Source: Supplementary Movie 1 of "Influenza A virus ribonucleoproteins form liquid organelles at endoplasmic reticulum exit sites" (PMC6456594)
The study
The authors use live and fixed imaging of infected cultured cells to ask how viral ribonucleoproteins (vRNPs: viral RNA bound by nucleoprotein, NP, and a polymerase made of PB1, PB2 and PA) are organised in the cytosol.

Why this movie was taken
It is part of checking the two fluorescent labelling systems used for live imaging. A549 cells (human lung epithelial line) were transfected with a plasmid encoding mCherry-NP and co-infected with a PR8 influenza virus that carries PA-GFP in its genome (MOI 10 in the movie description, 5 in the figure legend). One cell is shown, at 16 h post-infection, with no drug treatment. Red should be mCherry-NP and green PA-GFP; places with both look yellow. Single merged panel; one image every 2.0 s for 5 min; clock in min:s. Scale bar 10 µm. A white box, if seen, was added by the authors to mark an example area.

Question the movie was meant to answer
How are the NP and PA signals distributed in a living infected cell, relative to each other and over time?

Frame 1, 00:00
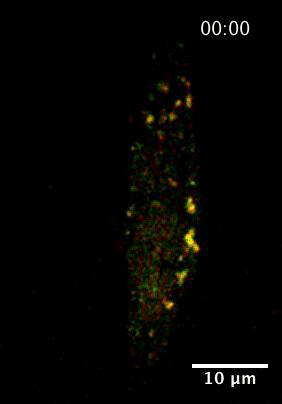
This is a human lung epithelial cell late in influenza A infection, when viral genome segments made in the nucleus should be moving toward assembly at the plasma membrane. Each of the eight segments is a vRNP: RNA wrapped by many NP copies, with one polymerase (PB1, PB2, PA) at its end. From other work, progeny vRNPs leave the nucleus, associate with Rab11-positive membranes and collect in cytosolic inclusions, where segments may meet before packaging. Here mCherry-NP comes from a plasmid and PA-GFP from the virus, so the test is whether two independently supplied vRNP components mark the same structures and stay together as these move.

At 16 h the cell already has discrete inclusions containing both proteins. The largest, irregular and up to about 3 µm long, line one flank beside a broad, dimly labelled region that is probably the nucleus; smaller ones cluster toward one tip. Their lobed outlines could be single bodies or several touching ones. The NP-to-PA balance varies between spots, and weak signal elsewhere could be free protein, small vRNP clusters or noise. Shared signal fits assembled vRNPs but does not prove them, since PA or NP could also gather unassembled. One frame says nothing yet about movement or fusion.

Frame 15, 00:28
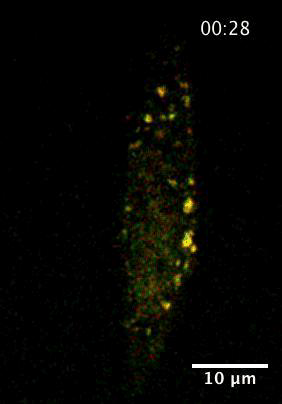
The inclusions are reshaping within seconds while keeping both NP and PA, so they behave as deformable, exchanging assemblies rather than rigid aggregates. The forked inclusion low on the nuclear flank stretches one arm at about 00:18, and by 00:24 that arm is a separate spot; at 00:28 it lies about 2 µm from the smaller parent body, an apparent fission. The largest inclusion extends a lobe that looks detached by about 00:10, then draws it back against the main body by 00:28. Its other small neighbour stays close without visibly blending in. The two-lobed inclusion farther along becomes more compact.

Most large bodies stay within about a micron of their starting place, so they are probably tethered or crowded, with local pulling by membranes or cytoskeletal motors perhaps stretching the arms. Liquid-like material could also do this, but so could touching vesicle clusters or movement through focus. Shared NP and PA in the pieces strengthens the case that the two labels travel together.

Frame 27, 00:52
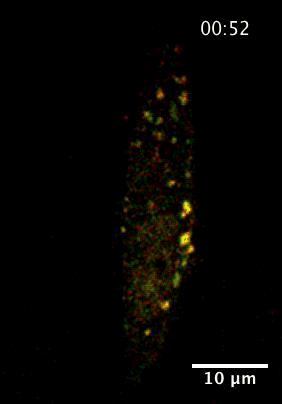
The large inclusions keep deforming and recovering while holding both NP and PA, which fits soft assemblies that are repeatedly pulled and then relax. The upper large one stretches along the cell edge by 00:32, and again at 00:40, then shortens; by 00:52 it carries a small lobe at its lower end, still in contact. The largest draws in its side lobe, elongates obliquely around 00:44, and is compact again at 00:52. Its small neighbour stays beside it without blending, so contact alone does not bring rapid fusion; separate tethers, or a gap in depth, might keep them apart.

Lower on this flank, the arm that split off the forked inclusion stays a separate spot: it dims at 00:38 to 00:40 but is back by 00:42 to 00:44, so that split has not reversed. A second small spot beside it, already present at 00:00, fades by about 00:50, perhaps leaving focus. Toward the tip, a bright inclusion loses half its peak signal between 00:44 and 00:46, leaving weaker spots: dispersal, splitting or a focus change are all possible. NP and PA stay together in the large bodies, whereas the balance in faint spots is too noisy to interpret.

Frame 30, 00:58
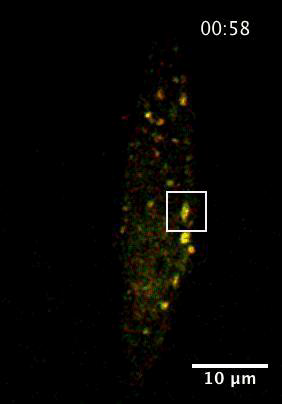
The upper large inclusion, now boxed by the authors as an example of shared NP and PA signal, is again drawn out along the cell edge while remaining one body. The small lobe at its lower end stops being distinct by 00:54, and the inclusion becomes a tapered spindle by 00:56. Merging or rearrangement of a flexible cluster could both do this. It looks dimmer by 00:58, but its summed signal has barely changed, so the material is mostly spread along a longer body rather than lost. A faint spot lies just below it, perhaps shed material or a small passing cluster, so this is not yet a fission.

The spindle's long axis follows the cell edge, so pulling along cytoskeletal tracks is plausible, though no tracks are labelled. Just below, the largest inclusion holds its place and stays compact, and its small neighbour is rounder and more clearly separate. Because neighbours behave differently within six seconds, the forces are probably local rather than a shift of the whole cell. Toward the tip, the inclusion that had dimmed is as bright as before at 00:58, so it had not dissolved; a brief loss of focus or a stretch and recoil is likelier.

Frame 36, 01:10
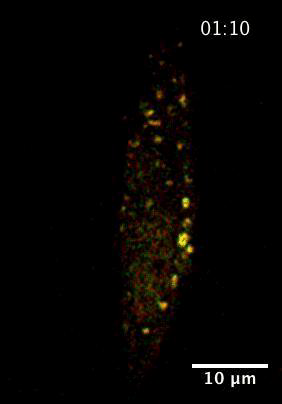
The boxed inclusion now divides, and both products carry NP and PA in similar proportion, so the two proteins are partitioned together rather than one being left behind. The spindle is drawn out further by 01:00, narrows at a waist at 01:02, and is two bodies by 01:04. The break therefore takes only a few seconds, and the pieces then move apart more slowly, from about 1.9 to 2.6 µm centre to centre by 01:10. Their summed signal is roughly that of the parent, about 60% in the upper piece, as expected if one body was shared out. The faint spot seen at 00:58 came before this fission, though it may have been absorbed into the lower piece.

The upper piece becomes compact while the lower stays dimmer. Because the lower end was the brighter part just before the break, material may have flowed upward, or the lower piece may have left focus. Stretching, necking and recoil fit a soft body pulled from its ends, probably through motors or attached membranes; a dividing vesicle cluster would look similar. The lower piece still lies about 2.4 µm from the largest inclusion, and that inclusion's small neighbour again touches it yet stays distinct.

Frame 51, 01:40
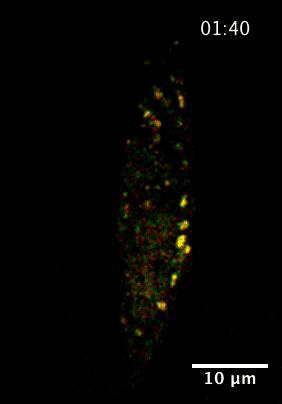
The fission of the boxed inclusion holds: for 30 s its two products stay apart, both positive for NP and PA. Their centres separate to about 3.0 µm by 01:16, largely because the lower piece moves toward the largest inclusion, closing from about 2.4 to 1.8 µm, and then the gap between the products barely changes to 01:40. The pull has probably eased, and each piece may be held by its own tether or by crowded cytoplasm. The lower piece regains roughly a third more signal and is clearly brighter by 01:40. This weakens the earlier idea that its material flowed upward; return to focus or compaction is likelier, although uptake of small vRNP clusters is possible.

The lower piece sits close to the largest inclusion without fusing, and that inclusion's small neighbour also stays distinct, so proximity alone still does not drive coalescence. Near the tip, an inclusion along the cell edge lengthens by about 01:24 and stays elongated, perhaps under sustained pull or as several aligned vesicle clusters. Large bodies keep both labels throughout, whereas the balance in faint spots remains unreliable.

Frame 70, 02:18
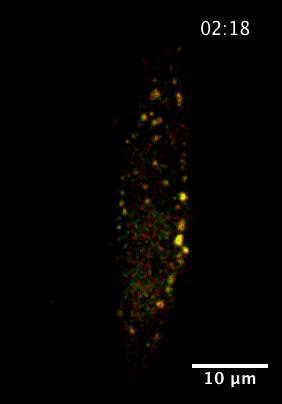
The fission products of the boxed inclusion have not rejoined; they step farther apart, from about 3.0 to 3.8 µm between centres within 10 s (01:40 to 01:50), then hold that spacing. The upper piece makes the step along the cell edge, lengthening at 01:42 and then rounding up, as a pulled soft body would; repacking of vesicles would look similar. A short move followed by a pause suits brief transport along a track, though none is labelled. A small spot lies just below the upper piece from 02:00, perhaps a shed fragment or an arriving vRNP cluster.

A small body appears by 01:46 beside the largest inclusion's neighbour. From about 02:12 it dims as the neighbour becomes brighter and more compact, so it may have been absorbed, although a focus change could do the same. Farther down, the remnant of the forked inclusion thins and fades from about 01:52, ending as two weak spots, so it may be dispersing, splitting or leaving focus.

The lowest inclusion and the lower fission product look NP-richer at 02:18, but the NP signal is relatively high across the whole cell in that frame, and the lowest inclusion looked PA-richer at 02:12, so signal fluctuation is likelier than loss of PA.

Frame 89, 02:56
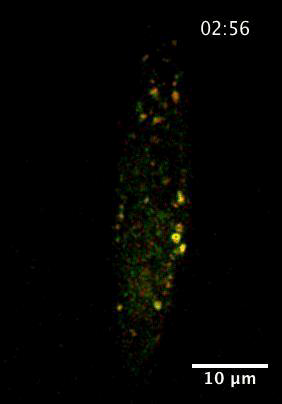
The inclusions crowd together, and brief contact is not followed by coalescence. The lower fission product closes on the largest inclusion, from about 2 to 1.3 µm between centres. The gap between them fills around 02:44 to 02:48, then reopens, and they remain two bodies at 02:56. The largest inclusion lengthens along the cell edge near 02:30, then rounds up, which again fits a soft body relaxing after pull. Its neighbour is brighter and rounder from about 02:20 and stays so, now without the small body that sat beside it, which supports the idea that this was taken in; better focus remains possible. In other work these inclusions have no bounding membrane, although they are packed with Rab11 vesicles (PMC10695400), so a surrounding membrane is an unlikely barrier; tethers, or bodies that overlap at different depths, are likelier.

The upper fission product stretches along the edge again by 02:56, about 3.9 µm from its partner, so the original split still holds.

The lowest inclusion regains a balanced NP and PA signal within 2 s, by 02:20, supporting fluctuation over loss of PA. The dim centre in the largest inclusion could suggest a shell, but image processing could create it. The remnant of the forked inclusion has not recovered; only weak spots remain.

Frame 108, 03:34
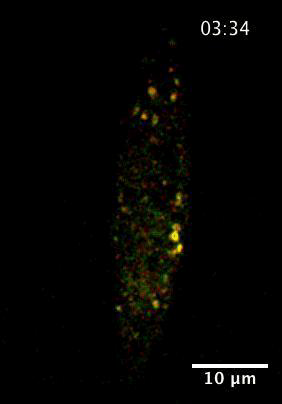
The upper product of the earlier fission appears to divide again, and both parts still carry NP and PA, so repeated splitting does not separate the two proteins. It is one elongated body until 03:08, then two spots by 03:16, about 1.1 µm apart. They stay close and fade by 03:34, when the gap is no longer clear. Slow shedding of vRNP clusters, partial rejoining or loss of focus could explain this, so the second split is less certain than the first.

The lower product and the largest inclusion, about 1.2 µm between centres, lose the gap between them from about 03:18, and it has not returned at 03:34 except for a moment near 03:26. A dim lobe and a bright body can still be told apart by brightness, and the pair keeps its lobed outline. In other work, fused inclusions round into one sphere in about 6 s (PMC10154025), so this longer contact without rounding argues against ordinary droplet fusion; close packing or overlap in depth below the resolution limit is simpler.

The largest inclusion's other neighbour has a string of small beads reaching inward from about 03:04, shortening to a dim lobe by 03:34, perhaps material being drawn out or small clusters docking. The lowest inclusion's label balance only fluctuates.

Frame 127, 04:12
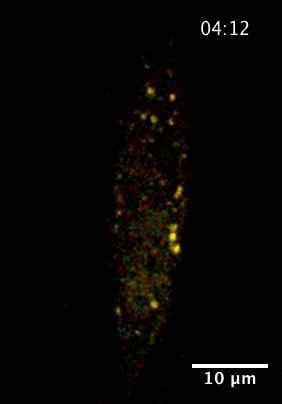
The largest inclusion shrinks: it loses nearly a third of its signal in both labels between about 03:40 and 04:05, and its neighbour now matches or exceeds it. The neighbour brightens a little over the same time. Some vRNPs could have passed between them, but no bridge is resolved, and a small tilt in focus would look similar.

The lower product stays joined to the largest inclusion with no visible gap until about 04:08; a gap reappears at 04:10 to 04:12. So the two were in apparent contact for most of this interval, kept a lobed outline, and came apart, which fits tethered or overlapping bodies better than a completed merger.

The upper product behaves more like a flexible cluster than one cleanly dividing droplet. It is a compact body at 03:40; a small satellite lies below it on and off from about 03:42, and at 04:12 the body is a beaded rod along the cell edge. Its own signal stays low, while the region including its satellites keeps most of the total, so material has probably been strung out or shed rather than regathered. The original fission still holds, with centres now about 4.5 µm apart, up from about 3.8, mainly because the upper one moved. The largest inclusion's dim centre is gone by 04:12, weakening the idea of a shell. NP and PA remain together in all these bodies.

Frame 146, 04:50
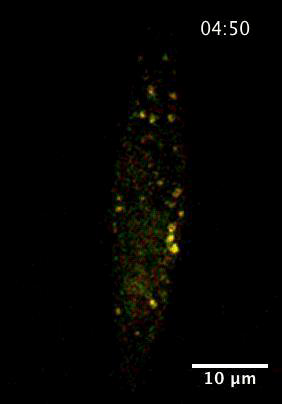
The inclusion chain along the nuclear flank keeps its organisation despite constant jostling. The lower fission product and the largest inclusion are clearly apart at 04:18 to 04:28, blend into one elongated body around 04:32 to 04:38, and are separate again and about 1.4 µm apart at 04:50. Contact of several seconds that reverses without rounding favours tethered bodies, or bodies overlapping at different depths, over a merger of free droplets. The largest inclusion no longer shrinks, and its neighbour, about 1.4 µm away, is now the brighter of the two.

The upper product relaxes from a beaded rod into a shorter body, still about 4.4 µm from its partner, so the first fission lasts. Two small clusters lie along the edge below it: the inner satellite seen before, on and off, and an outer one from about 04:18 that moves toward the lower product. On the opposite flank, spots that had been there all along are somewhat brighter, probably by better focus or local gathering rather than new arrival. Dim centres come and go in different inclusions, further weakening the shell idea. NP and PA still remain together in all the large bodies.

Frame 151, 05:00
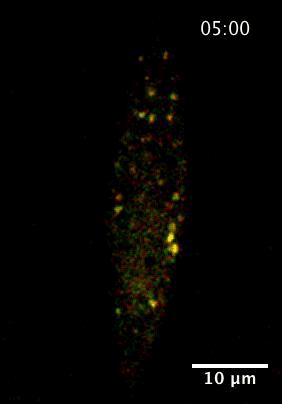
The inclusion chain ends the recording still jostling without coalescing. The lower fission product, the largest inclusion and its neighbour stay in near contact, about 1.5 µm between successive centres, yet remain three bodies. The inclusion that began as the largest now holds only about 60% of its signal at 01:04, while its neighbour has gained about 60% and is the biggest of the three. Because their combined signal falls only slightly, transfer of vRNPs is possible, but growth from small clusters together with a focus change would look the same.

The upper product strings out along the cell edge at 04:54 to 04:56, then appears as one small spot by 05:00, about 4 µm from its partner. A flexible vesicle cluster bunching up would do this, though the signal in its region also falls, so part of it has probably left focus.

On the opposite flank, paired spots shift their NP-to-PA balance within two seconds, too fast and too inconsistent to show separation of the proteins. Over five minutes the large bodies kept both labels through stretching, splitting and contact, supporting shared vRNP-containing structures; what keeps touching bodies apart needs three-dimensional imaging with membrane and track markers.

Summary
Late in influenza infection, new vRNPs leave the nucleus and, in other work, gather on Rab11-positive membranes in cytosolic inclusions, where genome segments may meet before packaging; these inclusions behave as liquids and have no bounding membrane (PMC10695400). Here, inclusions carrying mCherry-NP and PA-GFP are present from 00:00, the largest along one flank of the probable nucleus and smaller ones toward a tip. They deform within seconds. A forked inclusion apparently splits at 00:18–00:28. The boxed inclusion is a spindle at 00:58, necks at 01:02 and is two bodies by 01:04; both pieces keep NP and PA, and the split lasts to 05:00. The pieces then separate in short moves with pauses (01:04–01:16, 01:40–01:50). The upper piece gives rise to a second spot (03:16) and small satellites, and its own signal falls by about half. The lower piece and the largest inclusion show no gap for most of 03:18–04:08, yet separate again. The largest inclusion loses about 40% of its signal while its neighbour gains about 60% and may absorb a small body (02:12–02:24). Soft bodies or flexible vesicle clusters, pulled and tethered, would explain this. Motors and membranes are unlabelled, so the mechanism remains a guess.

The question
NP and PA share the same discrete inclusions throughout, and they move, stretch and divide together. Every bright body sampled at 10 s intervals carried both, the centres of the two signals in the flank inclusions agreed on average to within about 0.04 µm, and both products of the 01:02–01:04 fission retained both in similar proportion. The movie therefore answers clearly for large inclusions, in this one cell. It answers only partly for small spots and diffuse signal, where the NP-to-PA balance fluctuates within seconds, sometimes across the whole cell in one frame, and a merged image cannot separate noise from free protein. Shared signal supports vRNP-containing structures, but without labelled viral RNA it does not prove assembled vRNPs, and light microscopy does not show molecular contact.

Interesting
1. Two large neighbours stay in apparent contact for up to about 50 s and then come apart (03:18–04:08, 04:32–04:38). In other work, fused inclusions round up in about 6 s (PMC10154025), and a companion movie of this study with PA-GFP alone shows an inclusion divide and then fuse again within about 10 s (00:52–01:02). So simple slow fusion is a weak explanation; tethers, or overlap at different depths, are likelier. Confidence is moderate. Fast z-stacks with a Rab11 marker, and photobleaching one body of a touching pair, would test it.

2. The largest inclusion shrinks as its neighbour grows, with their combined signal nearly kept. This could be exchange of vRNPs, or loss from one body and separate capture of small clusters by the other, or a tilt in focus. Confidence in the trend is good, in the cause low. Photoactivating one body and following its label would test it. The sideways move of about 2 µm seen along this flank is shared by both edges of the cell, so it is a shift of the whole cell or stage and says nothing about anchoring.

3. The boxed inclusion breaks within seconds after stretching along the cell edge, and its pieces later move in steps. Motor pulling on microtubules could do this. The split is clear, but the force is not seen here. In companion movies of this study, inclusions moved about 0.2 µm in 10 s in a nocodazole-treated cell and about 0.4 µm in its DMSO control, one cell each, which supports a role for microtubules. Labelled microtubules in a dividing inclusion, or laser cutting of tracks, would test it directly.

